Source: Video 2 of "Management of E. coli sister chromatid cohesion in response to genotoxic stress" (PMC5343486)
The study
The authors treat live Escherichia coli with DNA-damaging drugs, mainly mitomycin C (MMC, which crosslinks DNA), and study how the sister copies of the chromosome behave, and whether RecN, an SMC-like protein induced by the SOS response, plays a part.

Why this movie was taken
It shows a recN deletion mutant in MMC; a companion movie shows wild-type cells. A parS site at the ori-3 locus, 450 kb from the replication origin, is bound by a fluorescent ParB protein (ParB-pMT1-YFP according to the text), so bright spots mark copies of this locus. Single greyscale panel, very small crop (40 by 33 pixels), with no label, clock or scale bar. Cells are on an agarose pad; the methods give 10 µg/ml MMC, 30 °C and a spinning-disk confocal, with imaging starting about 5 min after first contact with MMC. The caption says one image every 3 min for 2 h, but the file has 30 frames, which would be about 1.5 h at that interval; exact times are unsure.

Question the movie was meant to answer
How do the number and positions of the tagged-locus spots change over time in MMC when RecN is absent?

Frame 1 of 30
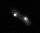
The recN-lacking E. coli cell carries a parS tag at ori-3, 450 kb from the origin, and ParB-YFP gathers there, so each focus marks one copy of the locus, or several copies too close together to resolve. Normally the replication fork passes ori-3, the two sisters stay paired for a while, probably because their DNA is intertwined, and topoisomerase IV then frees them to move toward opposite cell halves. MMC crosslinks the strands and blocks forks. Repair by RecA needs an intact sister as template, and the SOS response induces RecN, thought to help hold or bring sisters together. Without RecN, the test is whether separated copies can still come back together.

About 5 min into MMC, two well-separated ori-3 foci lie along a faint, elongated haze of ParB not bound at parS. This fits a locus already replicated and segregated before much damage response could develop. One focus is compact; the other is dimmer and broader, with a shoulder, which could mean two barely separated sisters, locus motion or slight defocus. The haze appears continuous but weak between the foci, so I cannot tell whether this is one long cell or two recently divided or dividing ones.

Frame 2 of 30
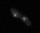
The two ori-3 copies remain apart, each holding its own ParB cluster, so about one interval further into MMC there is no sign of sisters rejoining. The broader focus sits slightly nearer the compact one, but the gap shrinks by only about an eighth, which is within what a locus can cover by jiggling in the nucleoid. One step is not evidence of directed movement. Its shoulder has also changed shape, which weakens the idea of two stably resolved sisters there and favours locus motion or defocus, though an unresolved pair is still possible.

Both foci are much dimmer while the diffuse ParB haze is not. Bleaching alone should dim both pools, so a slight focus shift, which hurts compact spots most, is the likelier cause. ParB leaving parS at both copies at once is possible but less likely. The haze traces the cell body beyond both foci, as it did one frame ago, yet still does not settle whether this is one cell or two.

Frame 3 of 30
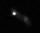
The two ori-3 copies have moved apart again, so the small approach in the last interval was not the start of sisters rejoining. Their gap is about a third wider than one frame ago and somewhat wider than at the start, with each locus displaced outward along the cell. This back-and-forth suits loci that wander within the nucleoid and are no longer held together. Continued segregation could add to it, but one outward step cannot show that.

The compact ParB cluster has recovered strongly, which argues against bleaching or lasting loss of ParB from parS there and supports a focus change as the cause of the earlier dimming. The other copy is now only a broad, weak patch. It probably lies out of the focal plane, since two loci in one cell can sit at different depths. Local loss of ParB, or a locus moving during exposure, remains possible. The brightness difference therefore cannot be used to count copies.

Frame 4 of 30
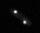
The two ori-3 copies stay fully separated, now each with a compact ParB cluster of nearly equal brightness. The recovery of the cluster that was a broad, weak patch one frame ago argues against lasting loss of ParB or of parS there, and supports that copy having been out of focus. Its single round shape, with no shoulder, further weakens the idea of two sisters side by side, though a pair too close to resolve would look the same.

The loci moved mainly across the cell's width, in opposite directions, so drift of the whole cell cannot explain it. Their gap grew by less than a tenth, so the widening of the last interval has not continued at that rate. The likeliest reading is that each locus wanders within its own part of the nucleoid, in depth as well as sideways. About 10 min after imaging began, by the nominal interval, the copies show no rejoining, but this may be too early to tell what RecN's absence changes.

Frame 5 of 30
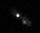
One ori-3 copy has moved inward along the cell while the other stayed where it was, so the gap between them has shrunk by about a third. The cell's far end also kept its place, so drift of the whole cell cannot explain this. It is the largest single step so far, but it only brings the gap back to about its narrowest earlier value, in frame 2, and the copies remain clearly separate. A locus relaxing back within loosely confined DNA would explain it, as would the start of an approach that does not need RecN; only further closing would favour the second. Nucleoid compaction under damage is a weaker candidate here, because in other work recN mutants given MMC did not compact their nucleoids (PMC10165496).

The copy that moved keeps a compact, bright ParB cluster. The stationary one has dimmed to less than half without shifting, probably by leaving focus again. The faint patch beyond it resembles the mottled ParB haze, so I would not count it as a third copy.

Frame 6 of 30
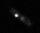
The two ori-3 copies may now be closer than at any earlier point, with their gap about a third smaller than one frame ago and below the narrowest earlier value. This time the dimmer copy moved inward, while the bright one shifted slightly outward, so the two are not converging symmetrically. The far end of the cell stayed roughly in place, so whole-cell drift does not explain it. A second step of closing makes an approach without RecN somewhat more plausible, but large swings of loosely confined DNA remain possible.

The caution is identity: the inner copy is now a broad patch only modestly brighter than the ParB haze. It is probably the same locus out of focus, but the real copy could have gone too dim to see, leaving only uneven haze. The patch lies near the middle of a haze that now looks more continuous, which favours one undivided cell without proving it.

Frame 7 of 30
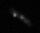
The two ori-3 copies have stopped closing. Their gap has reopened by about a seventh, because the outer copy stepped further outward, while the inner one made a smaller step that followed it inward and partly across the cell's width. This weakens the idea of a steady approach without RecN and again suits wandering loci, though the copies remain closer than in every earlier frame but the last.

The inner patch has persisted near midcell, slightly brighter and more compact, which makes a real ParB cluster likelier than chance unevenness in the haze. It may still not be the same copy seen further along the cell in frame 5. The outer cluster has roughly halved in brightness, and focus change is again a likelier explanation than loss of ParB.

ParB haze runs smoothly from the inner copy to the far end, so those belong to one cell body. It stays weak between the copies, leaving a division boundary there possible.

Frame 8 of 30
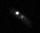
The two ori-3 copies are still separate, but the outer one has swung back, so its outward step of the last interval did not begin a retreat. Most of that swing was across the cell's width, and the inner copy barely moved. The gap shrank by about a fifth, to roughly its frame 6 value or slightly less, mainly because the smaller, inward part of the swing brought the outer copy nearer along the axis; the sideways part mostly lined the two copies up. A largely sideways swing fits a loosely confined locus better than a pull drawing sisters together, though the copies have now stayed close for three frames.

The outer ParB cluster is again compact and far brighter, which supports a return to focus over earlier loss of ParB; its brightness does not show that a sister has joined it. The inner cluster, seen in place for a third frame and now more compact, is very probably a real ori-3 copy.

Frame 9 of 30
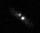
The two ori-3 copies are now closer than at any earlier point, with their gap about a quarter smaller than one frame ago, yet each still holds its own ParB cluster. The outer copy made a large inward step along the cell, while the inner one moved about half as far in the same direction, away from it. One copy has therefore gained on the other rather than both converging. The haze at both ends stayed roughly in place, so cell drift is unlikely to explain this.

The pair now sits near the middle of the haze. This strengthens the case for an approach that does not need RecN, but wandering loci can also meet by chance, and this is not rejoining. The brightness has switched between the copies, probably through focus; a swap of identities cannot be excluded. ParB haze extends outward from both but remains weak between them, so the copies could still lie on either side of a division site.

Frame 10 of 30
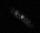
The two ori-3 copies have separated again, so the close approach in the last interval did not lead to the sisters rejoining. Their gap is about half as wide again as one frame ago, back to roughly its frame 6 value, because the outer copy now appears well outward along the cell. The inner copy moved less than half as far in the same general direction, and the cell's ends stayed roughly in place, so whole-cell drift does not explain the reopening. A close encounter undone within one interval suits wandering loci with nothing holding them together, and weakens the case for an approach without RecN. The gap is still narrower than in the first five frames, so the copies have not regained their early spacing.

Both ParB clusters have dimmed strongly while the haze has not, again pointing to focus. The outer copy is now a broad, elongated patch, so its position is uncertain, and its shape alone cannot show two sisters. The weak streaks between the copies are no brighter than mottled haze and need not be a third locus.

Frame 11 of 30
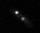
The two ori-3 copies have moved further apart, so the reopening that began in the last interval has continued and the close approach in frame 9 looks transient. Their gap has widened by a bit more than a quarter, to about its frame 5 value, mainly because the inner copy stepped toward the far end of the cell, largely along the long axis. That reverses its previous step, which suits a locus swinging back and forth within the nucleoid. With the spacing recovering without RecN, lasting nucleoid compaction under MMC becomes less likely, though the gap remains narrower than in frames 3 and 4.

The outer ParB cluster has returned as a bright, round spot close to where the broad patch was. This supports that patch having been the same locus out of focus and gives no sign of two resolved sisters there. The faint signal between the copies has changed shape and stayed weak, so it still looks like uneven ParB haze, not a third copy.

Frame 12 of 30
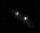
The two ori-3 copies stay apart with no sign of rejoining. Their gap has grown by less than a tenth, to about its frame 2 value, so lasting nucleoid compaction under MMC loses a little more support, although the gap is still about a seventh below where it started. The inner copy took the larger step, partly toward the far end of the cell and partly across its width, while the outer one moved less than half as far, inward along the axis. The outer copy has thus followed the inner without closing on it.

The ParB haze at the far end also appears shifted outward, so movement, bending or growth of that part of the cell could account for some of the inner copy's step. It is too faint to separate this from locus wandering.

Brightness has switched again, with the inner cluster now compact and the outer dimmer, probably through focus. Weak haze spans more of the gap between the copies, slightly favouring one undivided cell.

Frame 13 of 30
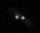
Both ori-3 copies have moved inward along the cell, the inner one somewhat further, the first clearly two-sided approach. Their gap has shrunk by nearly two-fifths, to roughly its frame 8 value but still wider than in frame 9, and each keeps its own ParB cluster. This is neither rejoining nor a new closest approach. It revives an approach without RecN as a possibility, but the frame 9 encounter was undone in one interval and this one may be too.

The outer copy's larger movement was across the cell's width, leaving it to one side of the haze. A pull toward its sister would not readily explain that component, but a wandering locus would. The far-end haze stays about as far out as in frame 12 and beyond where it lay at the start, while the near end has hardly moved. This suits slow growth of the cell toward that end, so the copies came together in a body that was not shrinking.

The clusters are now similarly bright. The outer one is elongated, perhaps from motion during exposure or an unresolved sister pair. Signal between them stays weak, leaving the one-cell question open.

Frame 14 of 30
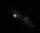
The two ori-3 copies have sprung apart, so the two-sided approach of the last interval was undone without rejoining, as in frame 9. Both appear to have moved outward along the cell, the inner one further, and their gap has nearly doubled to roughly its starting value, still about a sixth below the widest, in frame 4. Such a large reversal in one interval suits unlinked loci wandering in the nucleoid, and it counts against lasting compaction under MMC or a sustained approach without RecN.

The measurement depends on the inner copy, which is now a broad patch little brighter than the ParB haze. No compact cluster remains where it sat, so it has probably moved and left focus, but the patch could be haze alone. The outer cluster stays bright, arguing against ParB loss at both copies.

Haze now fills two stretches of cell with a weak, narrow zone between them. That could be a division site or mottling. The far-end haze reaches further out again and the whole haze is now about a sixth longer than at the start, so the cell is probably elongating.

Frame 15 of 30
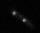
The two ori-3 copies stay fully apart, and the wide gap of the last interval has held, even growing by less than a tenth, though it remains about a tenth below the widest so far, in frame 4. The outer copy moved outward along the cell and partly across its width, while the inner one moved mainly across, in the opposite sideways direction, and slightly inward. Such uncoordinated steps suit separate loci wandering in the nucleoid, with nothing drawing the sisters together about 40 min after imaging began, by the nominal interval.

The inner ParB cluster is again compact and about as bright as the outer, so this copy was not lost. That makes the weak patch in frame 14 more likely to have been this locus out of focus, though its exact position then remains doubtful.

The inner cluster now sits beside the weak zone seen in frame 14, and its glow partly masks that zone, so a division site there is neither confirmed nor excluded.

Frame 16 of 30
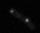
The two ori-3 copies are now further apart than at any earlier point. Their gap has widened by about two-fifths in one interval, about a quarter beyond the previous maximum, because both moved outward: the outer copy almost purely along the cell, the inner one mostly along it and partly across. About 45 min after imaging began, by the nominal interval, this is the opposite of sisters rejoining and counts strongly against lasting nucleoid compaction under MMC. Resumed segregation is possible, but so is an unusually large swing, and only a sustained gap would separate them.

The cell's haze also reaches further out, but it lengthened by only about a tenth in this interval. Elongation, or two daughter cells sliding apart, could therefore have carried the loci only part of the way. The inner copy now sits just beyond a narrow, weak zone, leaving one copy in each haze stretch. That suits a division site between them, but faint haze still crosses it, so one undivided cell remains possible.

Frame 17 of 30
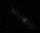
The two ori-3 copies have drawn partly back from their widest separation. Their gap has narrowed by roughly an eighth but is still about a fifth wider than in frame 15, so the large spacing has mostly held for a second interval. This keeps resumed segregation or cell elongation possible without establishing either, and there is no sign of sisters rejoining. The inner copy made most of the step, inward along the cell and partly across it, while the outer one shifted little and mostly sideways. This again suits loosely confined loci.

Both ParB clusters have dimmed and broadened, and this time the diffuse haze has weakened too. A focus shift across the cell would explain all three, while bleaching alone would not broaden the clusters. The outer position is therefore uncertain, and the inner cluster's shoulder cannot be taken as two sisters. The inner copy's glow now overlaps the former weak zone, so whether a division site lies there remains unresolved.

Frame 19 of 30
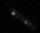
The two ori-3 copies drew together and sprang apart again, ending with about the same wide gap as in frame 17. At frame 18 the gap was about a fifth smaller, mainly because the outer copy appeared farther inward. That copy then swung back outward and across the cell's width while the inner one moved toward the far end. Another brief approach undone suits wandering loci, not sisters rejoining. Yet even that dip only returned to about the frame 15 spacing. The cell's haze is now about a third longer than at the start, and the gap spans about half of it, much as it did then. Elongation could therefore account for the wider spacing without any further segregation.

Both ParB clusters are compact and brighter again, supporting defocus in frame 17 over bleaching or loss from parS. The inner one's shoulder has gone, giving no evidence of two sisters there.

A fairly continuous ParB haze now links the copies along one side of the cell, favouring one undivided cell. Other recN mutants given MMC filament extensively (PMC10165496), probably because the SOS inhibitor SulA blocks division, which this movie does not test.

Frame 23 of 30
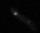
The two ori-3 copies end as far apart as in frame 19, with no rejoining about 66 min after imaging began, by the nominal interval. In between, their gap dipped by about a seventh at frame 22, when the outer copy lay farther inward, then reopened within one interval. Frame 20 cannot be measured reliably because that copy was nearly lost in the haze. The wide spacing has otherwise largely persisted since frame 16, strengthening the case for lasting segregation or elongation, with loci still wandering around it.

Each ParB cluster faded while the other stayed bright: the outer one at frame 20, the inner one now. The outer cluster's return argues against lasting ParB loss and for changing depth or focus. The inner copy is now a broad patch, so its exact position is doubtful.

ParB haze now runs almost unbroken between the copies and beyond both, further favouring one undivided cell, although a thin septum would not be visible.

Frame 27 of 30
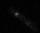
The two ori-3 copies have still not rejoined about 78 min after imaging began, by the nominal interval. Their gap narrowed by about a quarter at frame 26, where both ParB clusters were compact, then mostly reopened in one interval. The inner copy's travel along the cell accounts for most of this swing. The outer one mainly shifted across the cell's width and back, as expected for an unlinked locus moving within the nucleoid.

That dip was narrower than any reliable spacing since frame 16, so the wide separation is less steady than I suggested, and the case for lasting segregation or elongation is somewhat weaker. It was still far from the frame 9 encounter.

The inner copy is again a broad patch of uncertain position, but its compact return at frame 26 argues against loss of the locus or its ParB. The outer cluster was briefly lobed and is now a single spot, so separated sisters there are not supported. Faint patches beyond the inner copy look like uneven haze, not a third locus.

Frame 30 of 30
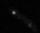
The two ori-3 copies finish widely apart and never rejoin, about 87 min after imaging began by the nominal interval. Since frame 27 their gap has grown by more than a third, to about a sixth beyond the frame 16 maximum, with both copies displaced outward along the cell. Much of the widening was already present at frame 28, when both ParB clusters were visible and the gap had just passed that maximum, so it does not rest only on frame 29, where both were too blurred to place well. The haze is now about two-fifths to a half longer than at the start, while the gap is nearly doubled, so elongation explains much of the separation but probably not all of this last swing outward, which could still reverse.

The outer ParB cluster returned bright and round after nearly vanishing, favouring defocus over loss from parS. Nearly continuous haze between the copies again suits one undivided cell.

Overall, this cell's sister loci approach transiently but do not stay together without RecN. That fits a role for RecN in re-pairing sisters, but only comparison with many wild-type cells could establish it.

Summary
ParB-YFP clusters on parS at ori-3, so each focus marks one copy of the locus or several unresolved copies. MMC crosslinks block replication forks. RecA-dependent repair needs an intact sister, and SOS-induced RecN is thought to help keep or bring sisters together.

This recN-lacking cell starts with two copies already apart. By the nominal interval, they wander widely for 10 to 15 min, then lie closer from frame 6 to frame 13 (15–36 min), with the smallest gap at frame 9 (24 min). They never merge, and each approach is undone. From frame 16 (45 min) they are mostly far apart, with brief dips, and they finish at frame 30 (87 min) with a gap nearly twice the starting one and about a sixth beyond frame 16. The cell meanwhile elongates, mainly at one end. As a share of cell length, the gap averages about half in frames 1–5, a quarter in frames 6–13 and a little over two-fifths in frames 16–28, then reaches nearly three-fifths at the end, close to its early peak at frame 4. The late widening is therefore largely a return to the early layout in a longer cell. The motion suits unlinked loci wandering in the nucleoid. Focus fading probably reflects mainly depth changes, with gradual bleaching and dilution possible.

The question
Without RecN, this cell shows two ori-3 foci wherever both can be seen, with no lasting merger and no convincing third. Their spacing fluctuates, narrows around frames 6–13, reverses after the frame 9 encounter, and widens from frame 16 to the maximum at frame 30. The lack of rejoining is fairly clear, but frames 14, 20, 24, 25 and 29 are poor for position or counting, and unresolved sisters could hide within a focus.

The companion wild-type cell behaves differently. Its two foci also start apart and swing widely, but they close in at about 57–66 min and then stay within a short distance, often as one spot, until 2 h, while the cell doubles in length. The mutant recording covers the time at which the wild-type pair closed, yet its copies remain far apart. It stops at about 87 min, so later rejoining is untested. One cell of each kind cannot show that RecN's absence is the cause; that needs many wild-type and mutant cells, with and without MMC. The contrast agrees with other work in which RecN maintains sister contacts and nucleoid compaction in MMC (PMC10165496).

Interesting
The ParB haze ends roughly 40–50% longer than at the start, with no lasting break between the foci. The cell is probably elongating without dividing, as other recN mutants do in MMC (PMC10165496), although two adjoining daughters remain possible. Confidence is moderate. Membrane and DNA stains would test this, as would a sulA deletion if division is blocked.

The two foci never become four resolved foci in nearly 90 min. New rounds may not reach ori-3, or new sisters may stay unresolved. Confidence is low, because the untreated growth rate is unknown. Measuring copy number by sequencing or qPCR, plus a fluorescent replisome marker, would distinguish these.

The close phase at frames 6–13 is unlikely to be nucleoid compaction, which was absent in MMC-treated recN mutants elsewhere (PMC10165496). It may be a failed attempt at pairing, perhaps by RecA alone, or chance meetings of mobile loci. The wild-type foci make similarly large swings before they join, so mobility itself does not seem to need loss of RecN. Damage may raise it, as DNA breaks do in yeast (PMC8872016), but no untreated control is available here. Confidence is low. Fast three-dimensional tracking relative to the cell axis, with and without MMC, recN and recA, would test it.

